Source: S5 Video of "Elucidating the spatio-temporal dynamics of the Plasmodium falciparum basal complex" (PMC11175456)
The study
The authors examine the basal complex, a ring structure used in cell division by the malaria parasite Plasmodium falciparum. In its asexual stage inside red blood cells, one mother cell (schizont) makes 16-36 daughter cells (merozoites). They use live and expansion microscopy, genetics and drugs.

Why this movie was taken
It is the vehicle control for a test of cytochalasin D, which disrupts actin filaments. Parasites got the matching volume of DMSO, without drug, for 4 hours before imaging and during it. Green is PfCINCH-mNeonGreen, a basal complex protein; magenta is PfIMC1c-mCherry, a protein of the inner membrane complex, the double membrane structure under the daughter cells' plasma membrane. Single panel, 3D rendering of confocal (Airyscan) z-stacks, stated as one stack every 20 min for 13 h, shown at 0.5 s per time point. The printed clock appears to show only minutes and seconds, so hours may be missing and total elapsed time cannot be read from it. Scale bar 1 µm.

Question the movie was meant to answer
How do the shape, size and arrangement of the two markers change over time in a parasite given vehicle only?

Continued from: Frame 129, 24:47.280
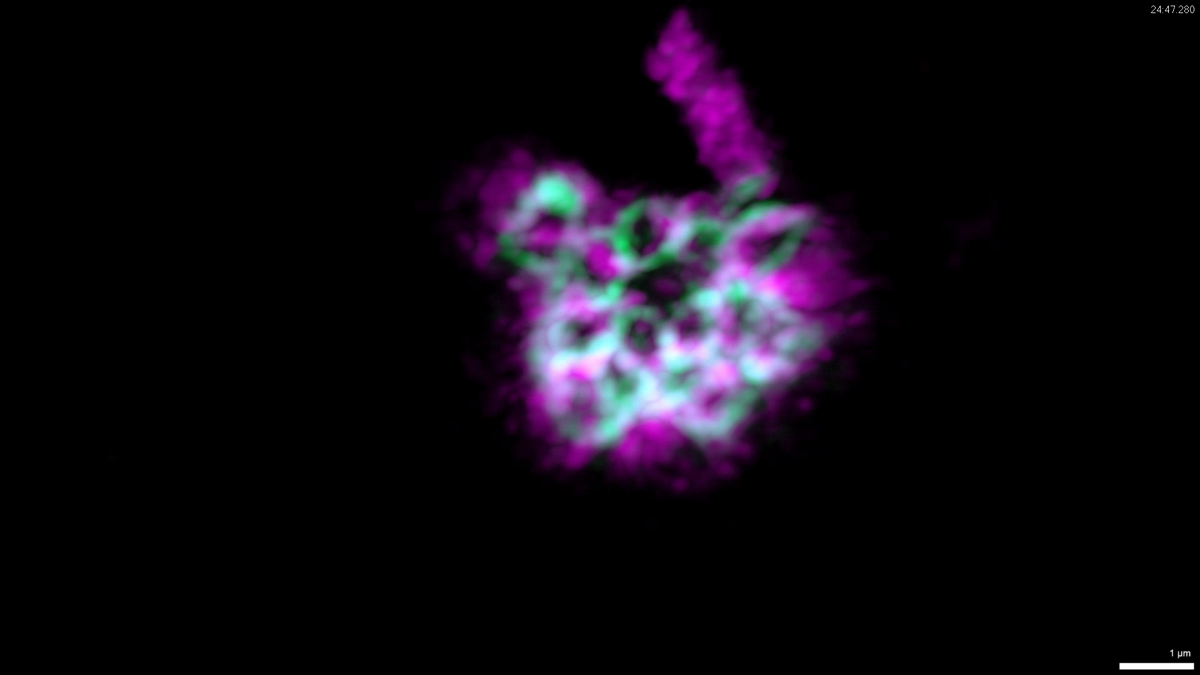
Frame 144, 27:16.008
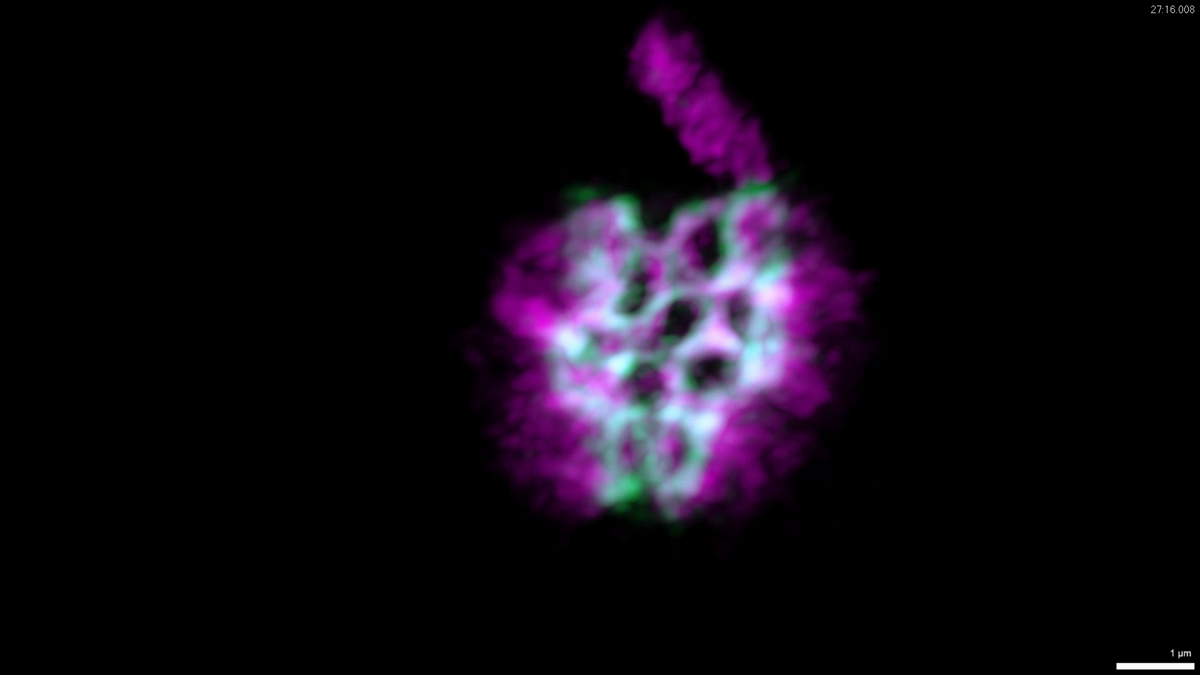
The schizont now shows its clearest division into two zones, with basal complexes gathered toward the middle and IMC1c-rich IMC extending outward from them. The PfCINCH core is about 3 µm wide, down from roughly 4 µm, while IMC1c spreads almost 1 µm beyond it on both flanks where there were only patchy caps. This is what lengthening merozoites should produce, as each ring moves inward from its apical end. But the core has also grown taller, from about 3.4 to 4 µm, in one step with the rod nearly unaltered. Much of the narrowing is therefore a turn of the parasite, and more IMC1c within existing sheets could widen the outer zone too, so elongation is only one possible reading.

The rings are packed like a honeycomb, with neighbouring rims touching. Their dark centres are still open, and the outlines measure about 0.7–0.9 µm, so they have not constricted. No separate central space stands out, and some dark spots could be gaps between rings, so its disappearance says nothing firm about how much shared cytoplasm is left.

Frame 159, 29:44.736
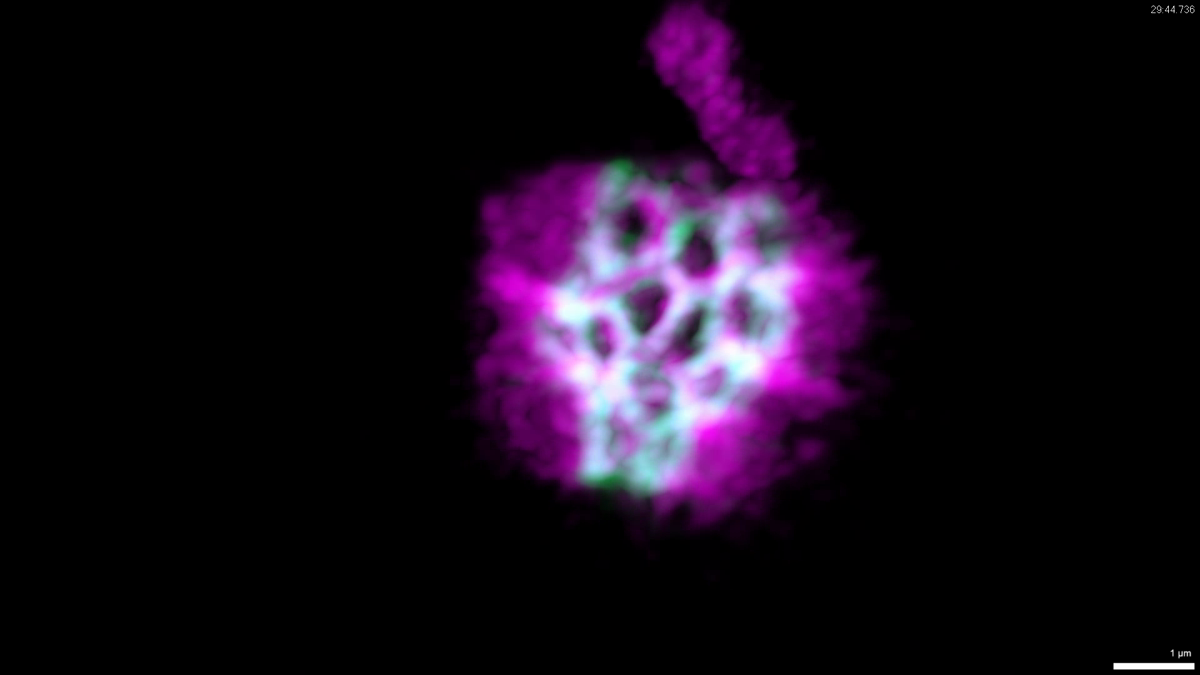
The schizont is probably still adding IMC to its daughters while their basal complexes stay open. IMC1c now fills the flanks as a denser, brighter zone and reaches about 1.3 µm beyond the rings at one upper shoulder, up from roughly 0.9 µm. Elsewhere the outer limit has hardly moved, so this looks more like IMC1c accumulating in existing sheets than general lengthening, although a more side-on stack of daughters would also brighten the flank.

PfCINCH keeps its honeycomb, still about 3 µm wide, and rings now occupy the former notch at the top. Most clear outlines measure about 0.6–0.9 µm around dark openings. The broad loops of earlier notes are missing, which hints at slight narrowing, but tilt and crowding could hide them. PfCINCH and IMC1c still coincide along many rims.

The layout again changed in one step, so some turning is likely. The rod's tip now lacks PfCINCH, supporting the view that their earlier contact was overlap.

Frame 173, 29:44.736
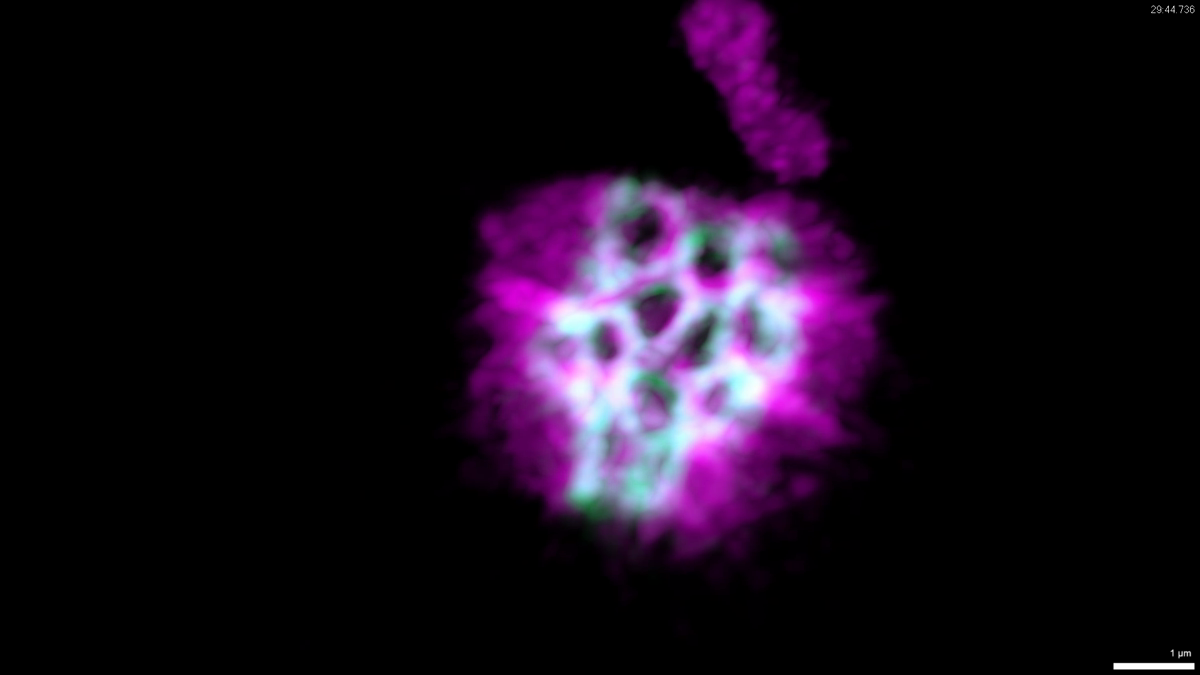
The schizont itself has not visibly advanced: the clock is unchanged, and its daughters and the rod only shift and tilt together, so this is the same time point from a slightly different angle.

The new angle helps with the anatomy. A basal complex low in the honeycomb, whose centre looked filled, now shows as an open PfCINCH loop about 0.6 µm across, while the opening of another near the top looks shorter and rounder. Small differences in ring diameter therefore can't be read as constriction, and I give less weight to my earlier hint of slight narrowing. The openings stay dark and IMC1c still surrounds the PfCINCH core, so open rings with IMC extending outward remain the best reading. IMC1c's reach at the upper shoulder also changes with tilt, so it is a poor measure of IMC length. A dark gap now separates the rod from the parasite, further supporting overlap rather than attachment.

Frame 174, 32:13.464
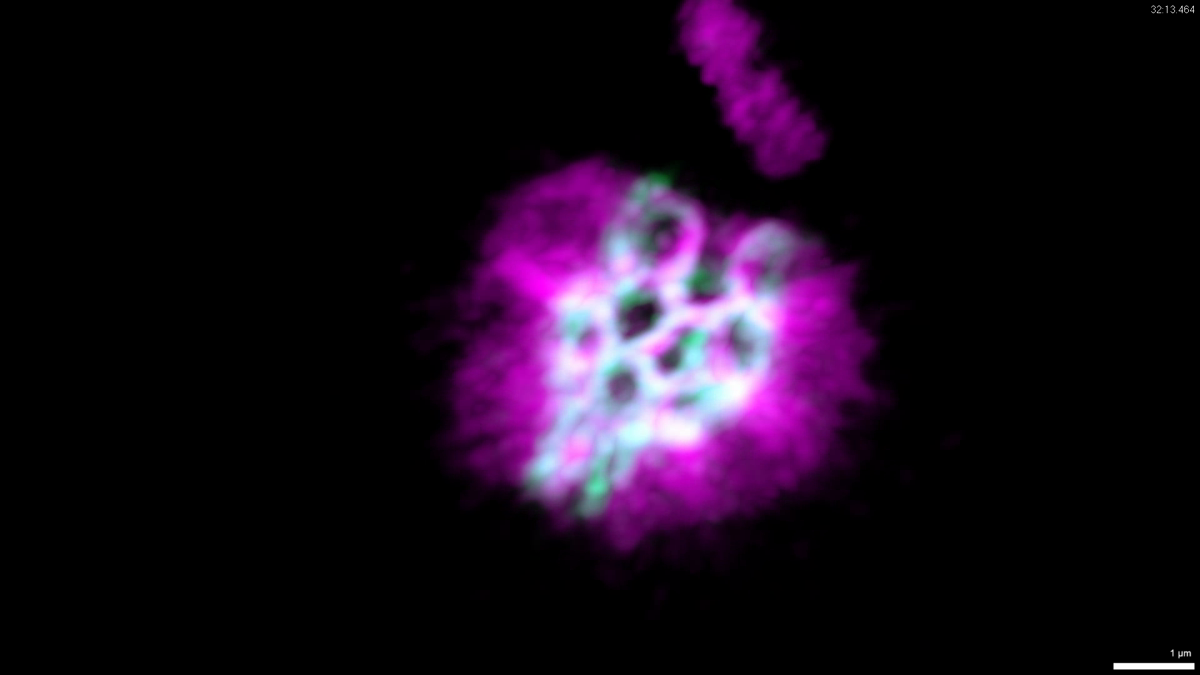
The schizont is probably carrying its basal complexes inward as IMC1c-bearing IMC extends behind them. The PfCINCH core has narrowed from about 3.2 to 2.9 µm across its short axis and covers a tenth less area, while the IMC1c zone outside it has deepened to about 1.1 µm. The rod is little altered, so tilt of the whole view is a weaker explanation than in the last note, though the daughters may still have turned inside the red blood cell.

The central openings are smaller, about 0.3–0.45 µm against 0.3–0.55 µm before, but the ring outlines themselves, at 0.65–0.9 µm, have not clearly changed. The rims have become thicker and brighter instead, so this could be PfCINCH packing more densely in the rims or simply more signal in the display, and it isn't yet constriction. All the clear rings remain open. At the top, a broad loop encloses a smaller rim with PfCINCH. This could be a daughter tapering from its IMC-lined body toward its basal ring, or two overlapping daughters. At the base, PfCINCH forms elongated bands rather than face-on loops, probably from basal complexes seen obliquely.

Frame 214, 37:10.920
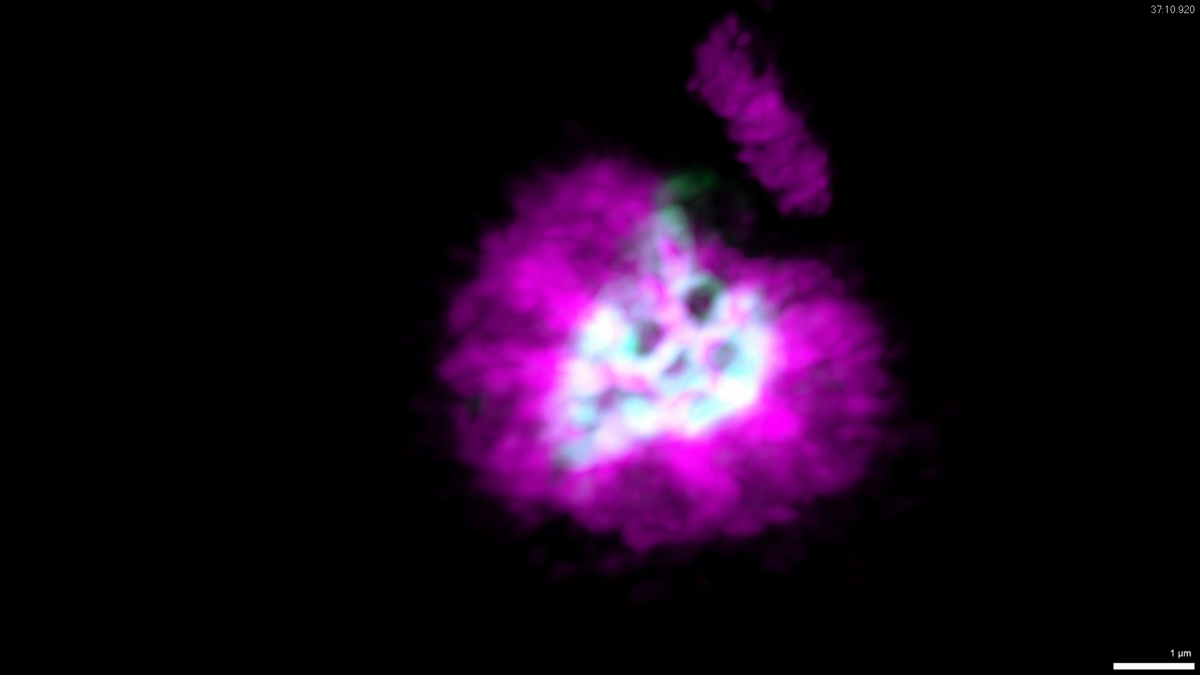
The schizont is probably drawing its basal complexes together and beginning to constrict them, the expected run-up to separating daughters. The PfCINCH core first formed a V with two arms reaching the upper margin, then compacted, and its covered area has fallen by about a quarter, from 8.4 to 6.2 µm². IMC1c now surrounds it at the base as well as on both flanks, about 1–1.4 µm deep, while the outer limit has moved little. So the rings have moved inward rather than the parasite swelling outward. Because the layout changed at both time steps, turning of the ring-bearing face could also shorten the core.

The clearest ring outlines are now about 0.5–0.75 µm, against 0.65–0.9 µm before, and their openings about 0.25–0.4 µm with bright rims. This is the first time the outlines themselves are smaller, so constriction is plausible, but none has closed. The wide loop at the top is gone; a faint PfCINCH arc lies beside the notch there, with little IMC1c. It may be a lagging basal complex seen obliquely or deeper in the cell, and I can't match it to the earlier loop.

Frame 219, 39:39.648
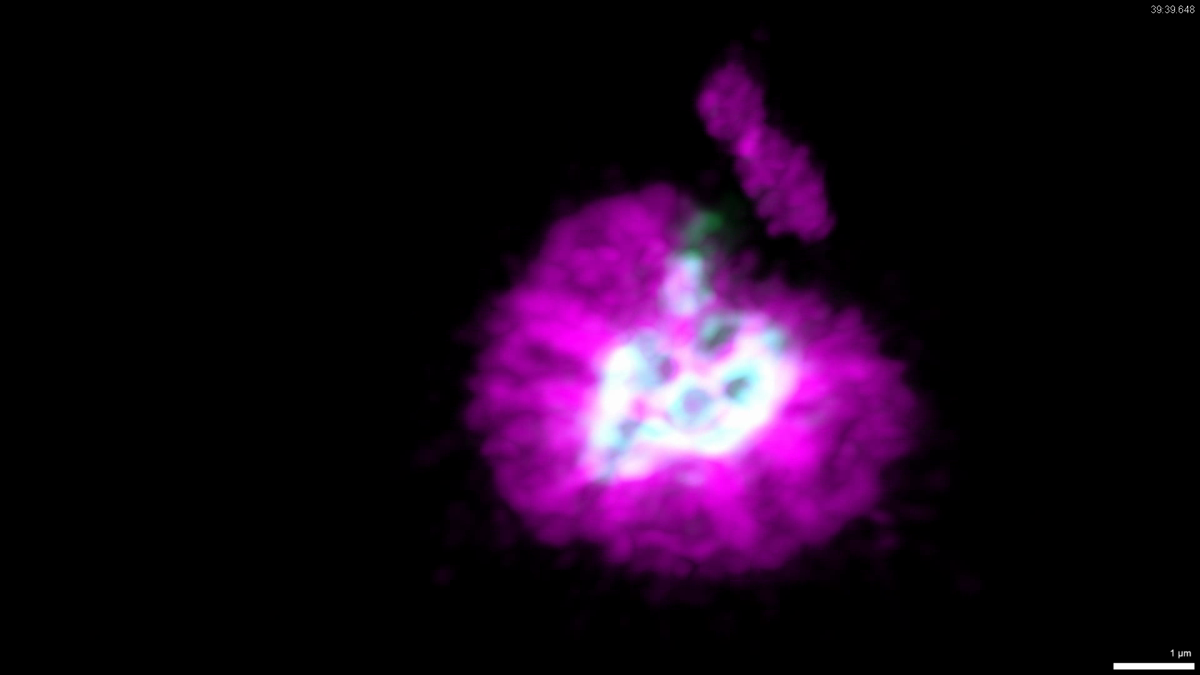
The schizont keeps gathering its basal complexes inward while the IMC holds its outer reach, consistent with merozoites nearing full length. The PfCINCH core has flattened slightly, to about 1.9 µm in height at a nearly constant width of 2.5 µm, and its rims have merged along the base and one flank into a thick band. IMC1c still spans about 5.5 µm and now shows faint streaks radiating from the core, as expected if elongated daughters lie side by side with their basal ends pointing inward.

Four rings, at the top, left, centre and right of the core, keep their relative positions across this step, so they can be compared directly. Their outlines average about 0.58 µm against 0.65 µm, while their openings stay near 0.3 µm. That is at most slight narrowing, and none has closed. Because the four kept their arrangement, a large turn is unlikely here. The arm toward the notch is now a compact patch with IMC1c, set apart from the core, perhaps a daughter whose ring is seen edge-on.

The rod now has a waist and slight kink, so it is not a perfectly unchanging body.

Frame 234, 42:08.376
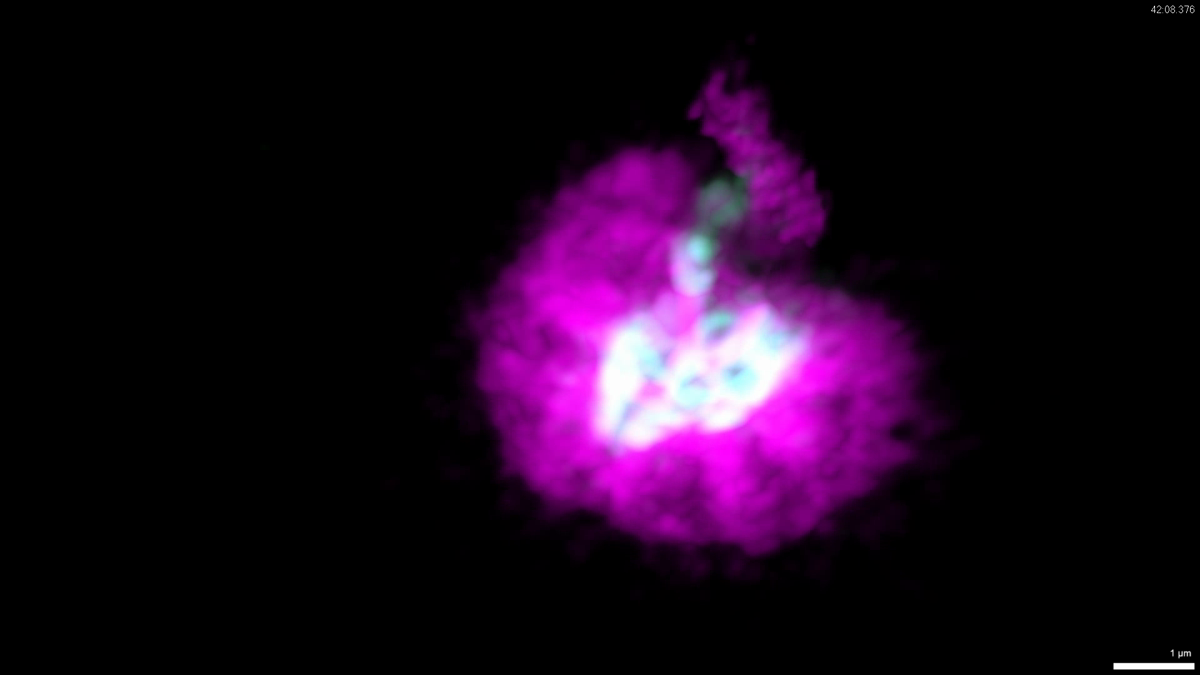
The schizont is probably constricting its basal complexes, and the evidence is better than before. The upper, left, central and right rings again keep their relative positions, and the dark openings of all four have shrunk, from about 0.2–0.35 to 0.16–0.24 µm. The outlines of the central and right rings also fell, from about 0.55 to 0.44 µm, while the upper one held near 0.65 µm and the left one near 0.5–0.6 µm, so the rings may not be tightening equally. From other work, basal complexes contract this way late in segmentation, from about 0.96 µm at their widest to about 0.13 µm (PMC10317984). IMC1c fits that timing, still spanning about 5.5 µm with little further outward growth.

Tilt remains a competing explanation: the upper ring looks flattened and the PfCINCH core is slightly shorter (about 1.8 µm) at nearly constant width. Saturated signal in the core could also fill small openings, so closure isn't shown.

In the notch, the PfCINCH arc now appears as a faint round patch about 0.5 µm across, perhaps a lagging or deeper ring turned toward us, and faint, smooth IMC1c begins to fill the gap between it and the rod, perhaps deeper daughters coming into view. The rod's waist has nearly gone, so it may depend on the viewing angle.

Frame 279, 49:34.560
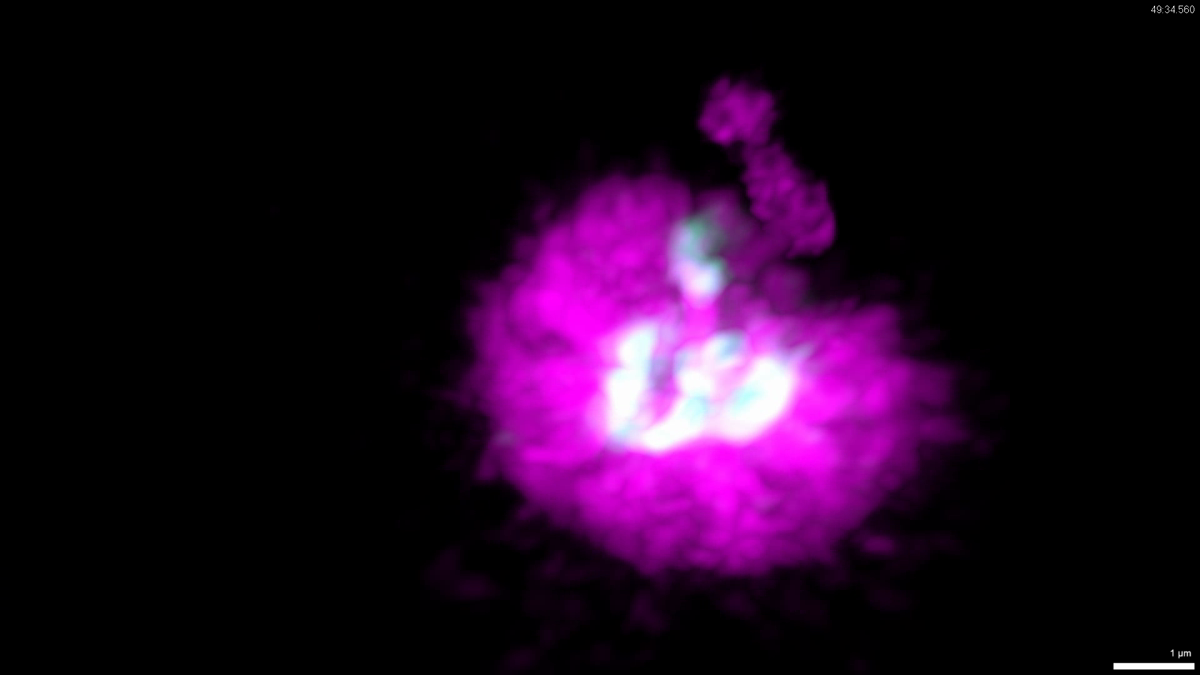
The schizont is probably tightening its basal complexes further, but I still can't show that any has closed. The dark PfCINCH openings that could be matched before, about 0.2 µm wide, mostly filled in at the first time step and are now small patches in thick bands. Constriction predicts this, though edge-on rings and saturated signal could also hide open centres. The core shrank only slightly, to about 2.4 by 1.6 µm, and then split into bands around a narrow dark cleft. A loop with an IMC1c-rich centre came and went on one flank; it was probably a gap between neighbouring rings.

IMC1c brightens around the core and its faint margin spreads to about 6 µm, perhaps from splayed daughters or amplified weak signal. The group stays together, with no sign of egress. In the notch, the separate round PfCINCH patch has merged into a hook with more IMC1c, and several smooth, rounded IMC1c bodies up to about 0.7 µm wide now fill the space beneath the rod. These are probably daughters lying deeper in the cell, where the image is dimmer and more blurred, so a deeper position explains the notch PfCINCH at least as well as a lagging daughter does.

The rod's waist has returned and lasted two time points, so it is more than a momentary effect of angle.

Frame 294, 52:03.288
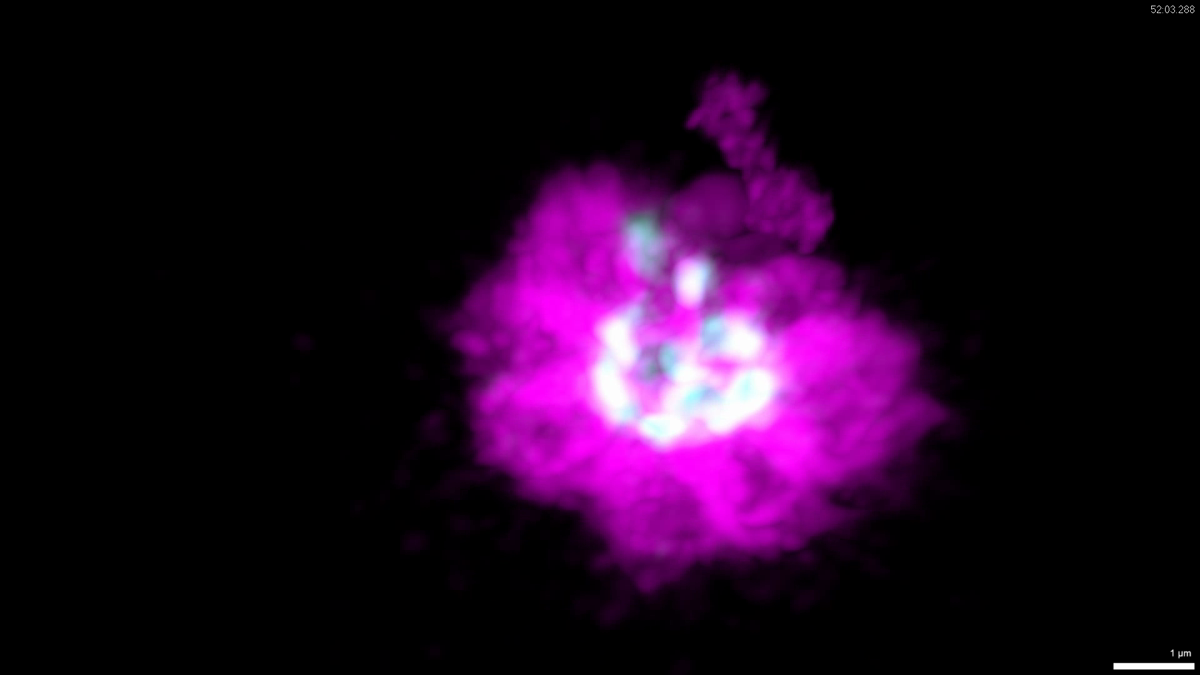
The schizont's basal complexes now look more like separate compact units, as expected if they are constricting around a shared centre, though closure still can't be shown. The thick PfCINCH bands have broken up in one time step into bright patches about 0.3–0.5 µm across, set around a core roughly 2.2 by 1.8 µm. Tightened rings at the merozoites' basal ends would give this pattern, with the last shared cytoplasm, the future residual body, probably between them. Less overlap after a turn, or less saturated signal, could also separate the patches.

IMC1c still spans about 6 µm, but its margin is now lobed and streaked, consistent with full-length daughters becoming individually distinct. They stay together, with no sign of egress.

The hook in the notch has separated into a compact, bright PfCINCH spot and a fainter patch, so it was probably two overlapping basal complexes, not one lagging daughter turning. Of the smooth IMC1c bodies in the notch, one beside the rod now looks round and almost 1 µm wide, about the size of a merozoite. It shows no PfCINCH of its own, so it may be a deeper daughter whose basal complex is hidden.

